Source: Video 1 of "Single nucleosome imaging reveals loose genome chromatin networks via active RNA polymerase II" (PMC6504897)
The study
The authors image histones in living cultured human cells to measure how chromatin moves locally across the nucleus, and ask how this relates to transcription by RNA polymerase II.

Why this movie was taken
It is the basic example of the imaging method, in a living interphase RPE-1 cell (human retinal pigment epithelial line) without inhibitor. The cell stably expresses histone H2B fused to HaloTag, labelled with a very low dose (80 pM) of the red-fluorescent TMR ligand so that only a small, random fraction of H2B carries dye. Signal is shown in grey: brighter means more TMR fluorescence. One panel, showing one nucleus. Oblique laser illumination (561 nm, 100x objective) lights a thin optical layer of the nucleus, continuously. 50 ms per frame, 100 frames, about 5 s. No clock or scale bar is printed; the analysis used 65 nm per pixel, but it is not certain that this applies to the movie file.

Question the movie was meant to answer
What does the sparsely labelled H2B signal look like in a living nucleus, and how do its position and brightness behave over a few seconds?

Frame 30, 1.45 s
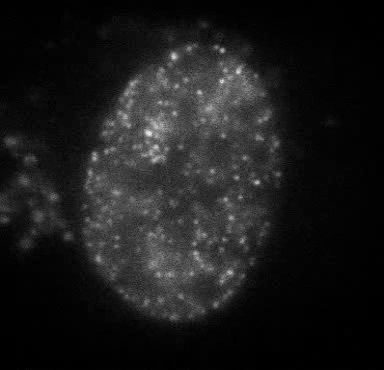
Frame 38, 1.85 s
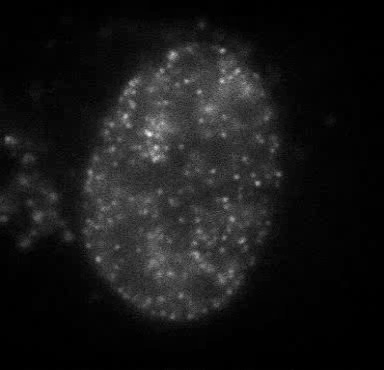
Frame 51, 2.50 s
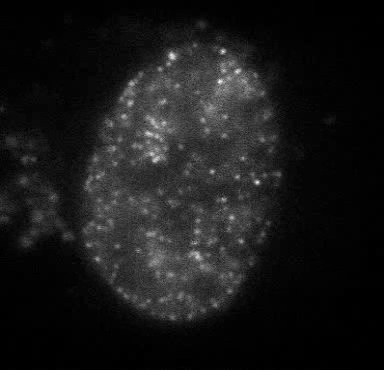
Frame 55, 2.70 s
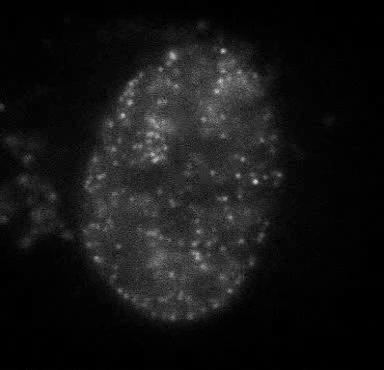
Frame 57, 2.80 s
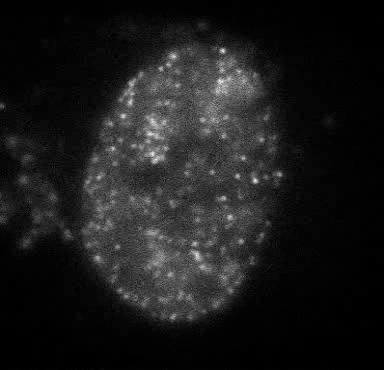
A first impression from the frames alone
Two sites in the dense patch stay put for several seconds while the dots around them change. Seen: the brightest spot of the patch and the spot at its lower end recur at almost the same positions at 1.40, 2.40, 2.95, 3.65, 4.20 and 4.95 s. The brightest spot dims near 2.40 s, but its site is still among the brightest in the patch at the end. The notes treat the dimming as unmasking and do not remark that the site persists. Inference: several labelled nucleosomes may share one small, nearly immobile chromatin focus, so the patch may behave more like a solid than the surrounding nucleoplasm. Crowding could instead pin the apparent centre by averaging several dots.

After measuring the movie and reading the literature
Two lasting chromatin spots are not unusually still
Two bright spots in a dense patch of one living human nucleus do stay in place for about five seconds, but dozens of ordinary spots in the same nucleus do too, so the movie gives no sign that this patch is unusually rigid.

Does the dense upper-left patch of this nucleus hold two nearly immobile sites, as a solid would? No raw file or fixed-cell movie was available, so stillness could be judged only against other dots in the same nucleus.

The sites are real. The brighter one (A) can be followed through 100 of 100 frames and the lower one (B) through 88. A's average position shifts by 0.65 px over the movie. Neither frozen compression blocks nor drift explains this.

But this is ordinary here. Fifty-nine tracks last at least 95 frames, only four of them in the patch. Against 22 bright, isolated interior dots, A sits at the 23rd percentile of mean squared displacement at half a second, and B at the 91st. Eight patch tracks do not differ as a group from the 22, although so few could hide a modest difference. Two findings lean the other way: A is in the lower quarter at four of six lags, and one neighbour shifts least of 67 long tracks. Another patch dot wanders 4.1 px, near the maximum. Patch dots do not move together, in 16 pairs or in nine closer than 10 px. The tracking does see mobility differences: long-lived dots have a median of 4.28 px2 in the alpha-amanitin cell, 1.45 here and 0.94 at the nuclear surface, one cell each. In simulations, single dots, overlapping pairs and crowds of ordinary dots all cover A's value.

Site A dims abruptly at 2.5 s, to 0.62 of its level, and to 0.63 in the separately processed Video 2 copy. None of 61 other long tracks does so at that frame, so it is not a display change. Before the drop A is brighter than the typical level of all 61; afterwards it is within their range. The likeliest reading is two or more overlapping dyes, one of which bleached. That is inference: A regains some brightness by the end, and 12 of 61 other dots show comparable drops at other times, so focus change or blinking remains possible. Whether the dyes shared one domain or overlapped by chance is untested.

The source paper supplies the ordinary explanation: confinement within about 141 nm and example dyes that bleach after about 4 and 8 s. In the parts read, it does not discuss this patch. Hi-D found interior mobility uncoupled from compaction.

Verdict: persistence confirmed but ordinary; unusual immobility and solid-like behaviour not supported in this one nucleus. A small by-product is that one spot was probably not a single molecule.

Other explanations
1. Solid-like, nearly immobile patch: about 4%. For: A at the 14th-23rd percentile at four of six lags (but 64th at 0.25 s, 36th at 2 s); neighbour (136,157) shifts only 0.08 px, the least of 67. Against: B at the 91st percentile; patch dot (123,163) shifts 4.1 px, 97th percentile; dots move independently, median correlation 0.02 in 16 patch pairs at 5-20 px and -0.36 to 0.12 in 9 pairs closer than 10 px, with 27 interior pairs at -0.10 to 0.09 quartiles.
2. Two dyes in one real sub-resolution domain: about 20%, compatible with the main reading. For: A moved <=0.8 px at the drop; its 0.5 s MSD did not rise (after/before 0.77; others 10-90%: 0.56-2.40, so uninformative). Against: chance overlap expected; no separating test in this file.
3. Crowding pins the centre: possible, not required. Simulated pair 0.90 (0.52-1.47), single dot 1.78 (1.22-2.22), crowd 2.04 (1.32-3.31) px2 at 0.5 s. A's 1.33 fits all three; B's 3.14 fits only the crowd.
4. Codec or display artefact: freezing rejected; a global change at frame 51 rejected (0 of 61).
5. Blink or loss of focus explains the drop: about 20%; partial regain of brightness favours it, abruptness does not.

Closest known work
Nearest opened: PMC6504897 (source). Same recording: confined motion over seconds and dyes that bleach in single steps, which explain lasting spots. Left as new: only that one spot in this patch was probably not a single molecule.
PMC7168861, Hi-D (passages opened): whole-nucleus DNA motion; interior mobility not tied to compaction, slow at the rim. Same direction as one dense interior patch here; differs in method and in having statistics over cells.
PMC13060598 (passages opened): liquid-like H1 in condensed domains in RPE-1; a different protein.
PMC8557566, review of solid and liquid chromatin (not opened; search).
PMC10065442 and PMC11952110: not in the open collection.

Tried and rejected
Patch stiller than matched dots: no difference, 8 versus 22 tracks. Patch dots moving together: no, 16 pairs and 9 close pairs. MSD change at the drop: uninformative against other tracks. Fixed-aperture control in a check: one control dot also fell at frames 51-65 in Video 2 but not in Video 1; so apertures following each dot were used in a check, where no other dot matched A's fall at that frame. A check flagged one isolated dot with a fitted step at frame 51; in a check the two weakest others there fell to 0.69 and 0.71, less than A. First Gaussian fit hit a bound and its amplitudes were dropped. Stepwise counting at B: no clean step. First Video 2 alignment failed (0.09), second succeeded (0.88). A check stopped on a coding error.

